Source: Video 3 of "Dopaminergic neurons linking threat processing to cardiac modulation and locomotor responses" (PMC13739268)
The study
The authors apply air puffs, used as a mechanical threat, to tethered adult Drosophila, record heartbeat and walking, and test what particular dopaminergic brain neurons do in the responses.

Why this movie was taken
It is the calcium imaging of DA-WED neurons, two pairs of dopaminergic neurons in the brain. They express jGCaMP7s (brighter when calcium rises; shown in grey). The live fly is held with its brain exposed and imaged in one plane by two-photon microscopy (152 frames per s, 0.388 µm per pixel as acquired). In the experiment, 0.5 s puffs are given at 1 Hz for 10 s. Left: a brain schematic (purple, neurons green) with a box; below it, the recording averaged over time, with both DA-WED neurons of the right hemisphere; an arrow marks the one enlarged at right. Right top: that neuron at time 0, a still for reference. Right bottom: its time-lapse from time 0, during which puffs were applied. No running clock or scale bar; playback speed is not stated.

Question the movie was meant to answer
Does calcium in a DA-WED neuron change while air puffs are applied, and if so how?

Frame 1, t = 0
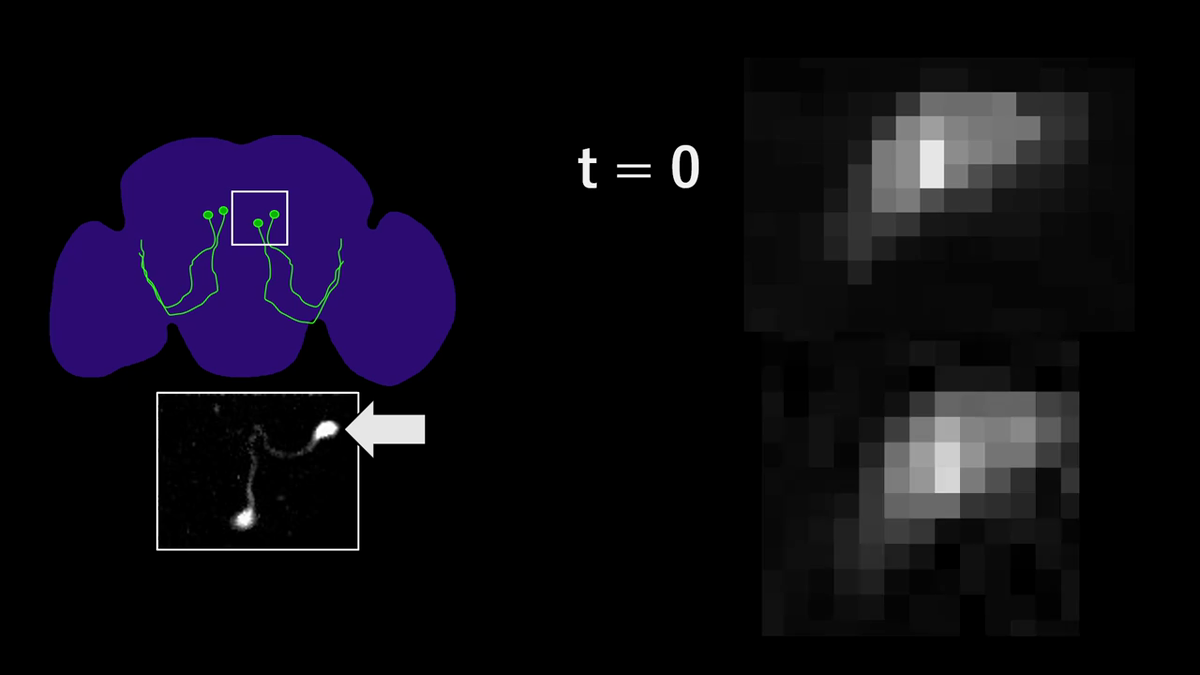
The DA-WED neurons are two pairs of dopaminergic cells, and both members of the right-hemisphere pair appear in the averaged recording, each cell body sending out a thin neurite that converges with the other's. Like most insect neurons they are unipolar: the soma sits at the end of one primary neurite, while synaptic input and output lie on distant branches, which the schematic shows running ventrally and then laterally. Their name suggests the wedge, a neuropil known from other work to receive antennal mechanosensory signals, so air puffs could plausibly reach them through the antennae or body bristles, directly or via intermediate neurons.

If puffs excite the cell, depolarization should open voltage-gated calcium channels and jGCaMP7s should brighten; inhibition of ongoing activity could dim it. Because this sensor decays slowly, responses to 1 Hz puffs may blur into a sustained change.

At time 0 the arrowed neuron is at its starting level. Its soma is moderately fluorescent with a brighter core, and a faint taper, probably the start of its neurite, leaves one end. The live cell closely matches its reference still, so no response is evident yet. Resting fluorescence combines sensor abundance with basal calcium, so brightness alone cannot say whether the neuron is silent or tonically active.

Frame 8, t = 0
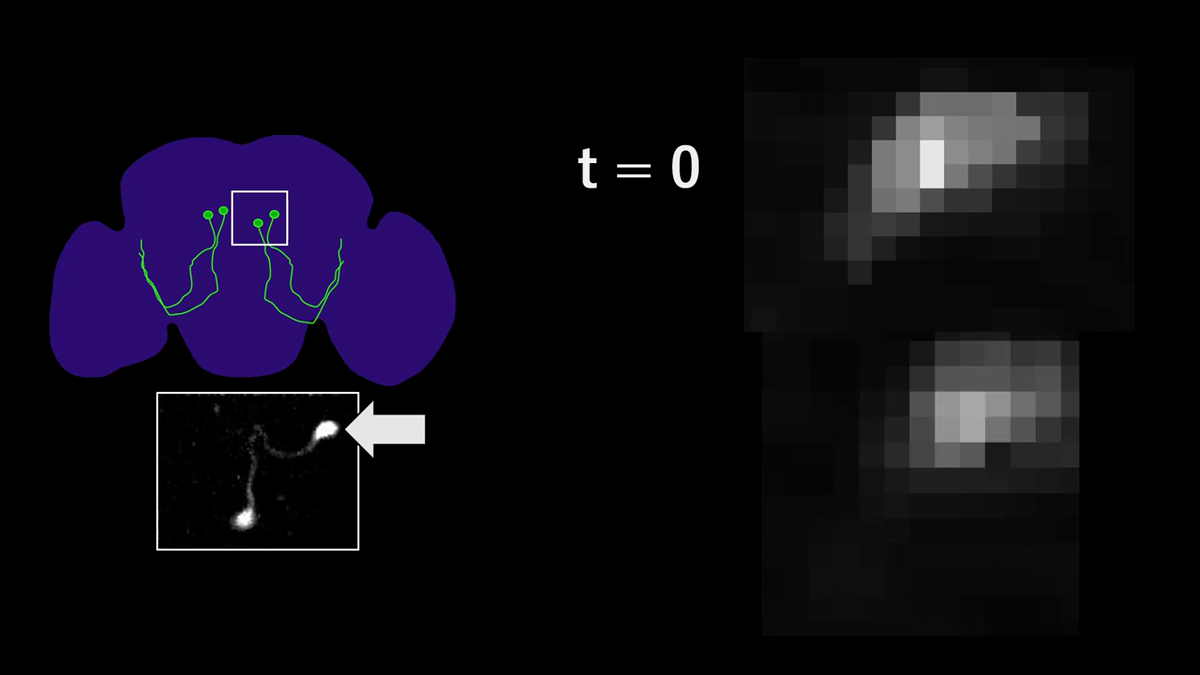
The DA-WED neuron is at rest: nothing yet signals a puff, and its soma fluctuates without a sustained calcium change. It brightens slightly over the first four frames, then loses almost a third of its signal from one frame to the next and ends roughly 40% fainter than it began. A real calcium change should raise or lower jGCaMP7s across a soma that keeps its place and outline. Here the big drop comes as the soma jumps toward its neurite end; it then shifts back the other way, changes from elongated to compact to irregular, and loses its neurite taper.

That combination suggests that the brain is moving, so the single imaging plane cuts different parts of the cell. Walking effort or contractions of muscles and the heart could all move an exposed brain, but the movie does not separate them. A drop this abrupt is hard to reconcile with a slowly decaying sensor, so falling calcium is the weaker explanation. A puff response would need to outlast these fluctuations.

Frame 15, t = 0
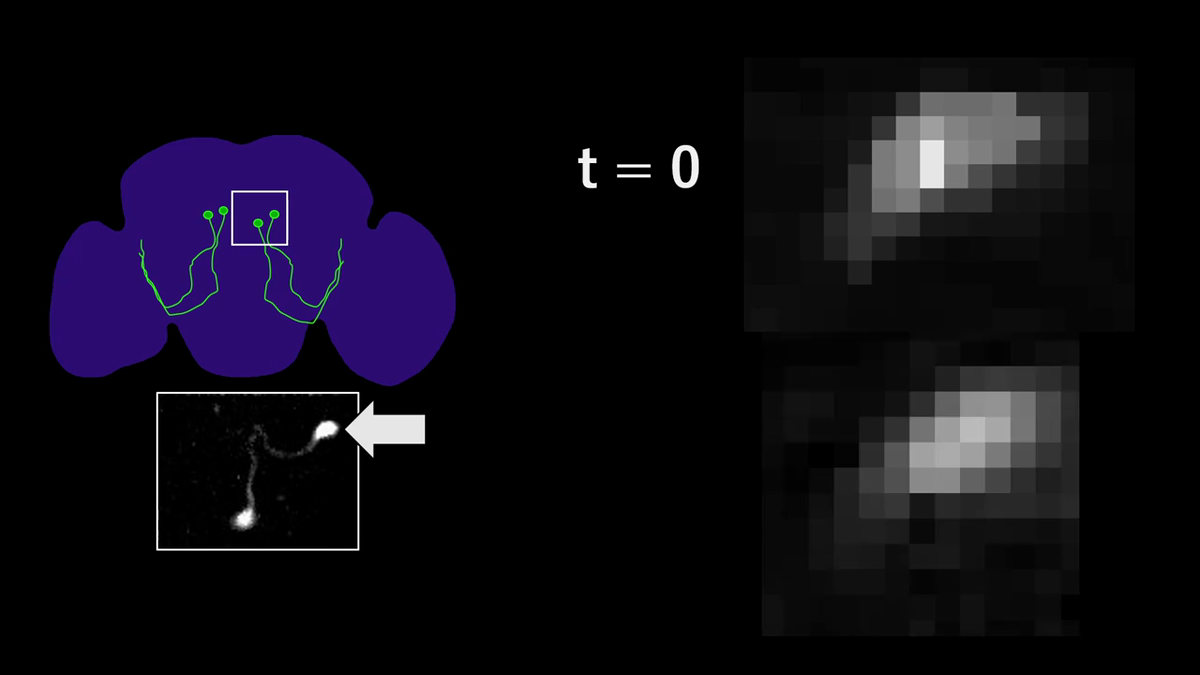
The DA-WED neuron drifts back to its resting level, still with nothing to signal a puff. The late dimming noted earlier reverses: its soma is again elongated, with a broad bright core and a faint taper toward the neurite, and its signal recovers over these frames to near the starting brightness. That recovery favours the soma having drifted partly out of the imaging plane over a lasting fall in calcium, since the shape returned together with the brightness. The cell keeps shifting and passes through a compact form on the way, so the brain is probably still moving.

These swings set the range of fluctuation that a puff response must exceed. The slight strengthening over the last few frames lies within it. Nor need a response appear first in the soma: in fly neurons the spike-initiation site often lies far from the cell body, which filters fast signals (PMC4433181), so somatic calcium can under-report and smooth activity in the branches.

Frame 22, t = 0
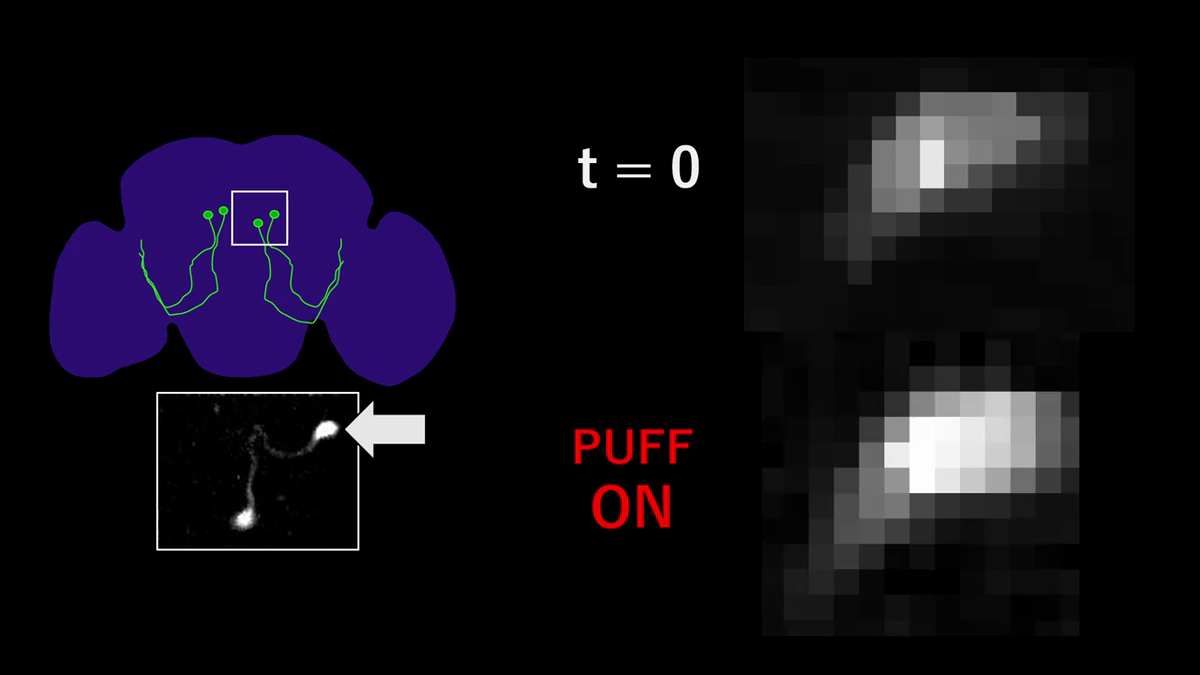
The DA-WED neuron is now responding to the puffs: its calcium rises sharply just after the puff marker comes on. Its soma stays within the earlier fluctuations for the first three frames with the marker, then brightens over the next three to about 1.9 times its pre-puff average, while its core nears the top of the display range, so the peak may be under-read. The proximal neurite brightens too, while the surroundings stay dark. The cell still jitters, and refocusing may add a little, but the rise clearly exceeds the earlier swings, which reached only about 1.3 times that average, and it builds in one direction. That favours a real calcium increase.

Mechanosensory input, probably from antennae or bristles through intermediate neurons, likely depolarizes the cell and opens voltage-gated calcium channels. The build-up over several frames fits repeated spiking or sustained depolarization, smoothed by the sensor; dopamine release itself is not shown. The short delay leaves room for transmission through relay neurons, but movement in these first frames makes it imprecise.

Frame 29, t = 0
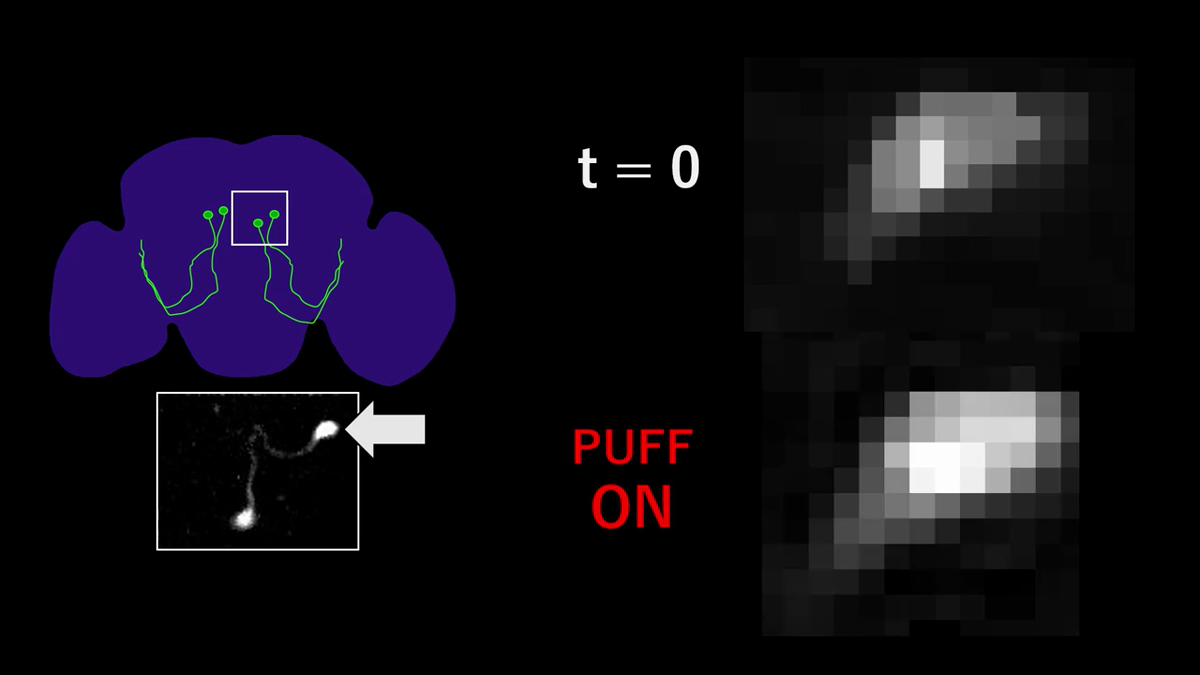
The DA-WED neuron keeps its calcium well above rest through this early part of the puff period. After a brief dip its soma regains the level it had just reached and passes it for a moment, at about twice the pre-puff average, ending about as bright as this interval began with the proximal neurite still visible. The core sits near the top of the display range, so slow growth there could be hidden.

The dip is a movement effect rather than calcium being cleared. In two frames the bright region shrinks to a compact patch displaced toward the neurite end and the taper weakens; soma and taper then recover together over a few frames as the cell moves back. A slowly decaying sensor such as jGCaMP7s would not be expected to lose about two thirds of its rise and regain it so abruptly.

The elevation suggests that calcium entry, probably from continued spiking or depolarization, at least matches extrusion and buffering for now. Slow sensor decay could also bridge separate bursts, so steady firing cannot be inferred.

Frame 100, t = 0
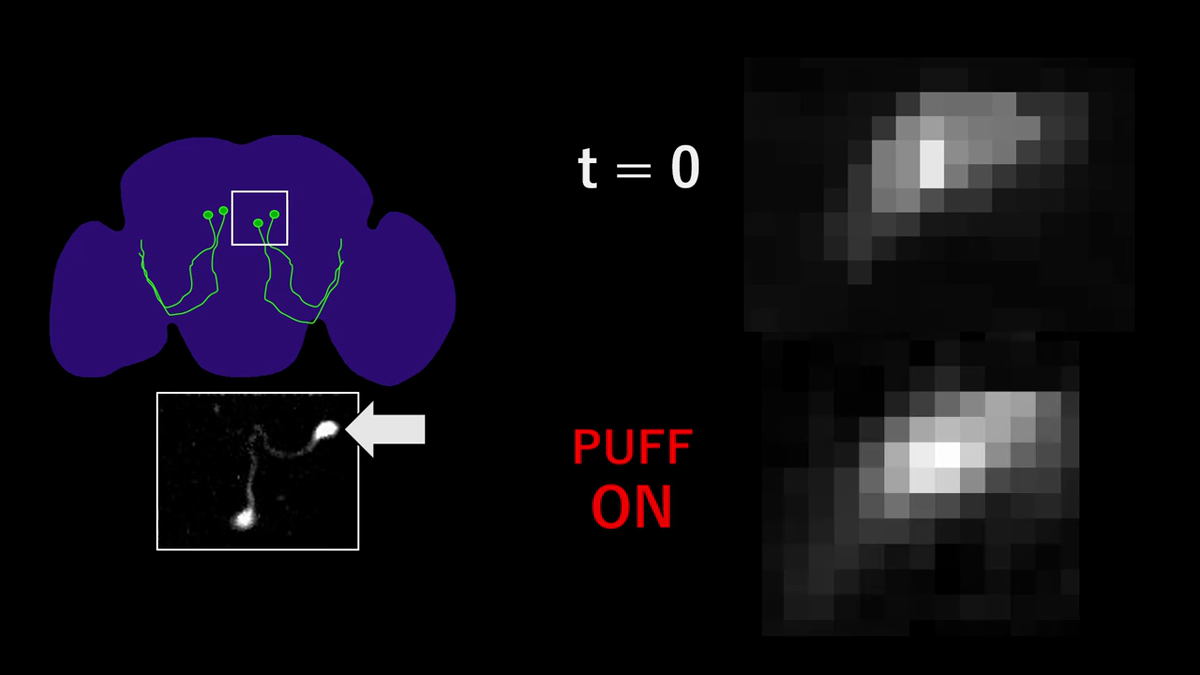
The DA-WED neuron's calcium now rises and falls in a regular rhythm on top of a raised level. Its soma reaches about twice its pre-puff brightness three times, roughly 30 frames apart, and sinks between these peaks and again at the end. Puffs come at 1 Hz, so evenly spaced pulses are what one response per puff would give; because the marker stays on throughout and playback speed is not stated, that match is an inference.

The first sinking goes to about 1.4 times rest and the next ones stop at about 1.5 to 1.6, while the peaks hardly change. Calcium entering with one puff is apparently not fully cleared before the next, so the floor of the response builds up. Slow jGCaMP7s decay would exaggerate this.

The soma and the start of its neurite also shift, tending to lie further toward the neurite side when bright, so puff force or the fly's own reaction may move the brain in step. Movement probably adds to each swing and causes the fast flicker within it. Peaks of equal height argue against strong habituation so far, although display saturation could hide a modest change.

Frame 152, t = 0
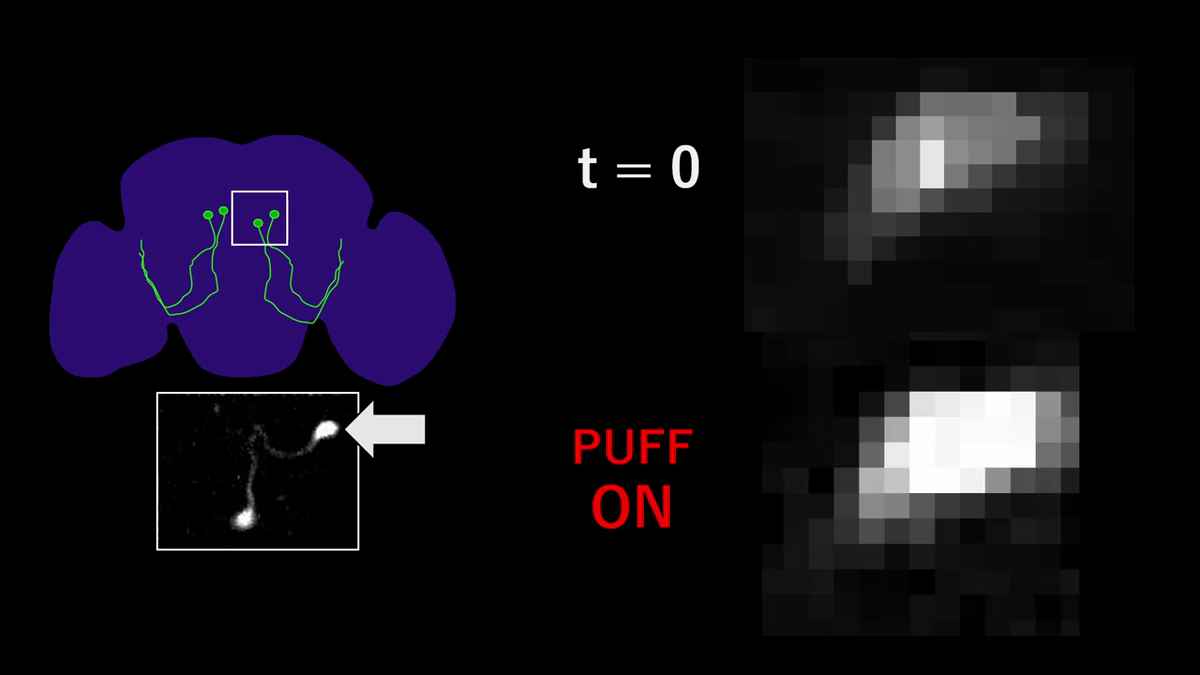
The DA-WED neuron keeps pulsing: its calcium completes another rise and fall and then rises again, with the same spacing of roughly 30 to 35 frames. Its soma peaks at about twice its pre-puff brightness, fades to about 1.5 times as it becomes broader and more diffuse, and climbs back until nearly the whole cell body sits at the top of the display range and the neurite base strengthens. This last bright phase is no higher than the earlier peaks when the whole cell is counted, so it is one more pulse rather than a further climb.

Each pulse probably reflects one puff: mechanosensory input depolarizes the cell, calcium enters, and pumps and exchangers lower it again before the next puff. Even the dim phase stays above rest, so calcium carries over between pulses.

The dim phase came with the soma displaced away from its neurite side, so movement out of the plane explains part of that fall. The unchanged peak height argues against strong adaptation, within the limits of a saturated display.

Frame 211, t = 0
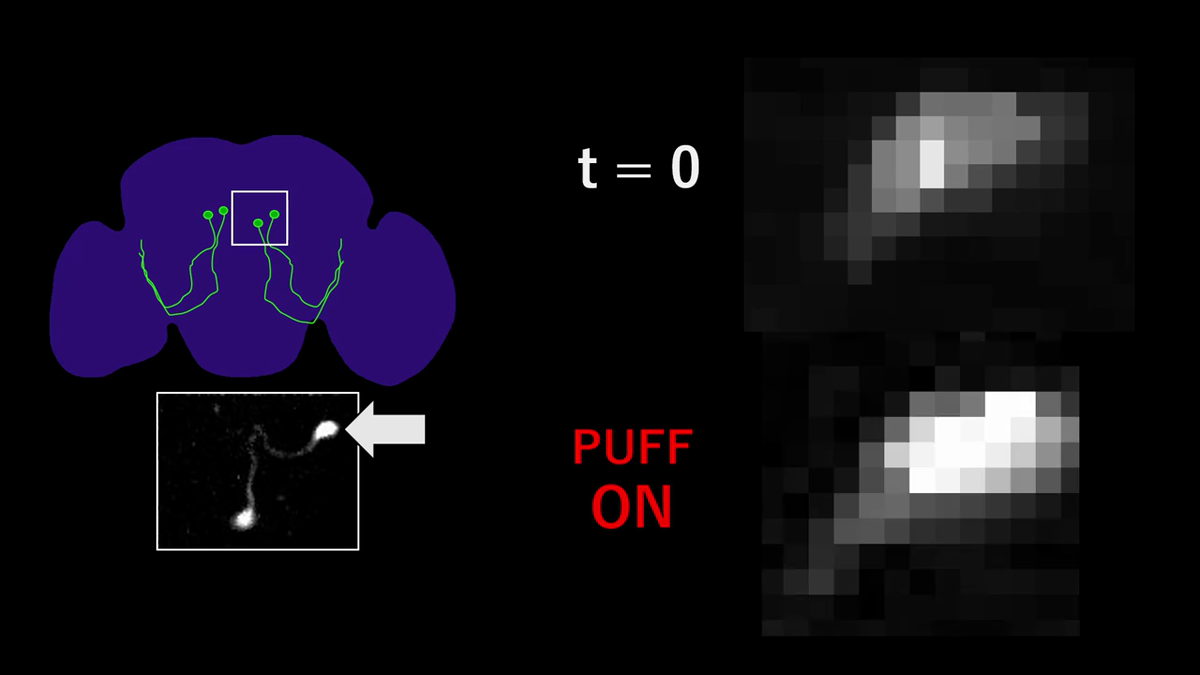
The DA-WED neuron goes through two more cycles of calcium fall and rise while the puffs continue. Its soma sinks to about 1.6 times its pre-puff brightness, returns to about twice, sinks again and ends bright, with the proximal neurite clearly in view. The peaks are again about 30 frames apart, keeping step with those before, which supports a response to each successive puff rather than irregular swings.

Brain movement cannot be ignored, because the soma also shifts a little in the same rhythm. However, the whole cell gains and loses signal, and it is brighter in the bright phase than in the dim phase even when it lies in the same place, so in-plane displacement alone does not account for the pulses. Movement through the depth of the plane remains possible.

Between pulses the cell stays well above its resting level and the peaks are undiminished, so mechanosensory drive, probably relayed through intermediate neurons, still admits calcium as effectively as in earlier cycles. Slow jGCaMP7s decay helps to fill the gaps, and display saturation could hide modest adaptation.

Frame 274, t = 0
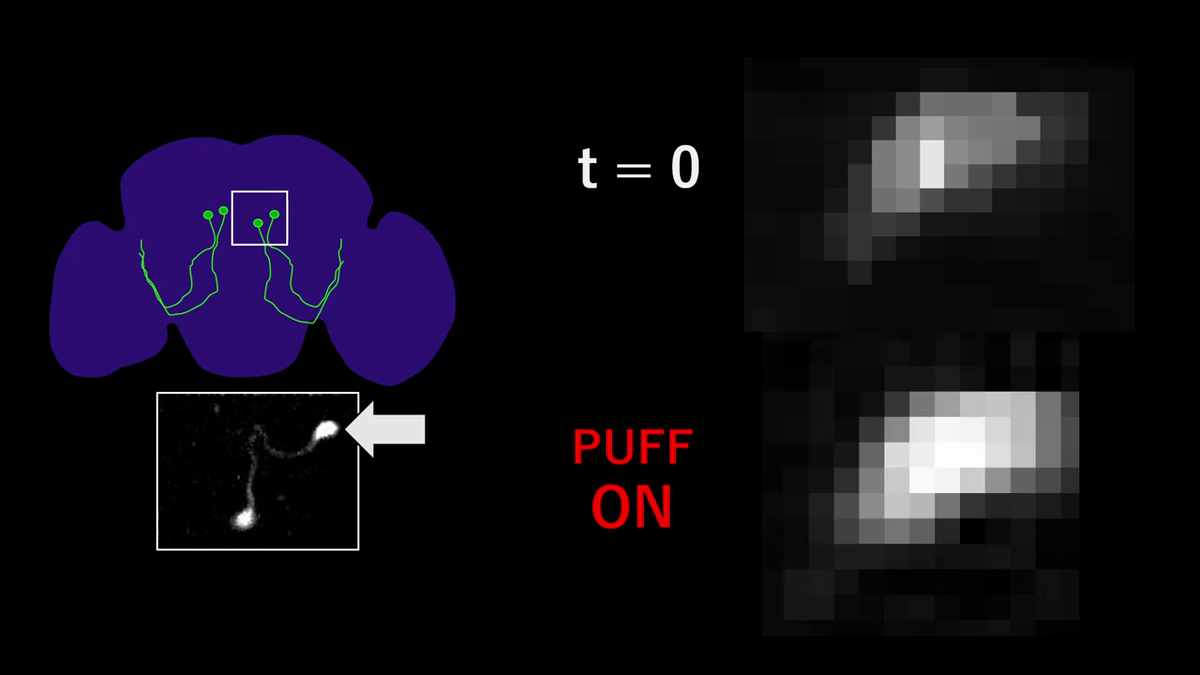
The DA-WED neuron's calcium continues to rise and fall with the puff rhythm, again twice in this interval, with no lasting change in peak level. Its soma fades to a greyer, more diffuse outline, regains a near-saturated core, fades again less deeply and brightens once more. The peaks remain at about twice the pre-puff brightness and roughly 30 frames apart. The floor between them is now about 1.6 to 1.7 times rest, clearly higher than after the first pulse.

The cell therefore combines two things: a pulse that probably follows each puff, and a raised floor that probably reflects calcium left over from earlier ones. Repeated depolarization or spiking, with clearance too slow to finish within one cycle, would produce both; slow jGCaMP7s decay would add to the raised floor. Constant peaks give no sign of adaptation, though saturation limits that reading.

The brightest region also moves from the far side of the soma to the neurite end and back, while the neurite base comes and goes. Such reshaping fits a moving brain carrying the cell through the imaging plane better than calcium being released or cleared locally.

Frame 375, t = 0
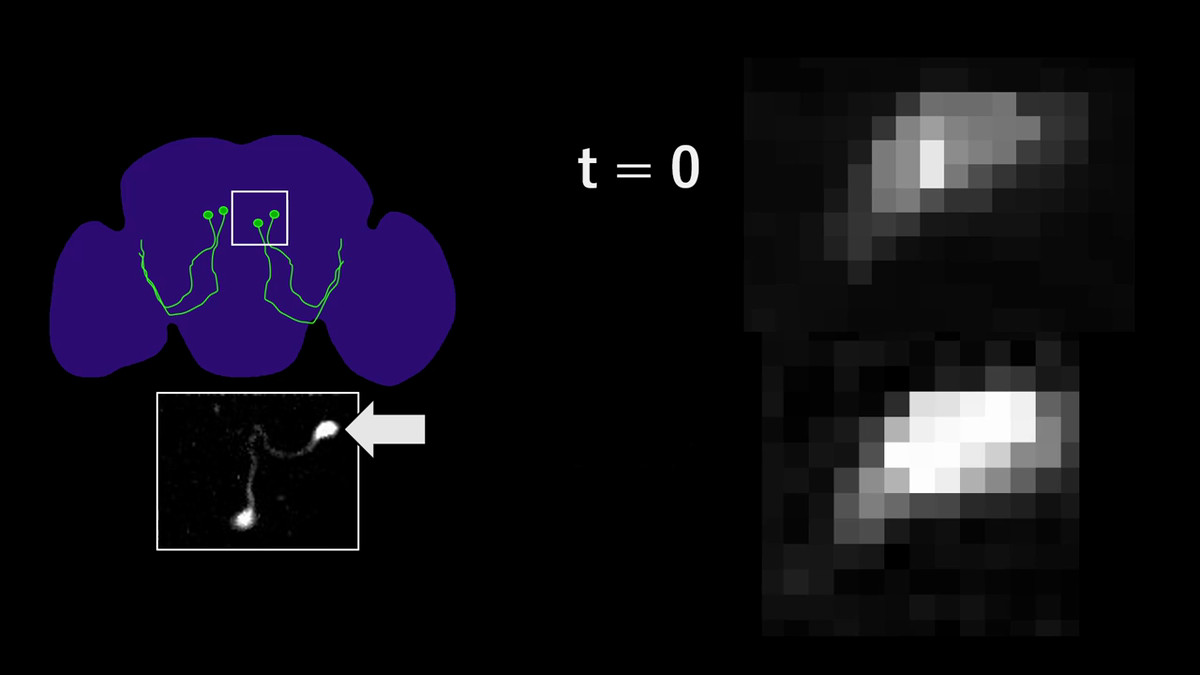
The DA-WED neuron goes through one last fall and rise, and the recording then stops with its calcium high. Its soma dims to about 1.65 times its pre-puff brightness and climbs back to about twice, the tenth rise since the marker came on and a match for the ten puffs in the experiment. The last pulse is as strong as the earlier ones, so the cell still answers at the end of the train without visible habituation, although display saturation could hide a modest decline.

From frame 299 onward the same image of the cell is held, and the marker goes off only in the final frame. The bright soma at that moment is therefore not a neuron that stays active after the puffs; nothing about recovery can be read from it.

If calcium entry depends on ongoing mechanosensory drive, it should fall back once the puffs end, as it partly does between pulses, with slow jGCaMP7s decay delaying the visible fall. A much longer elevation would suggest persistent firing or a lasting internal state. The movie does not show which happens.

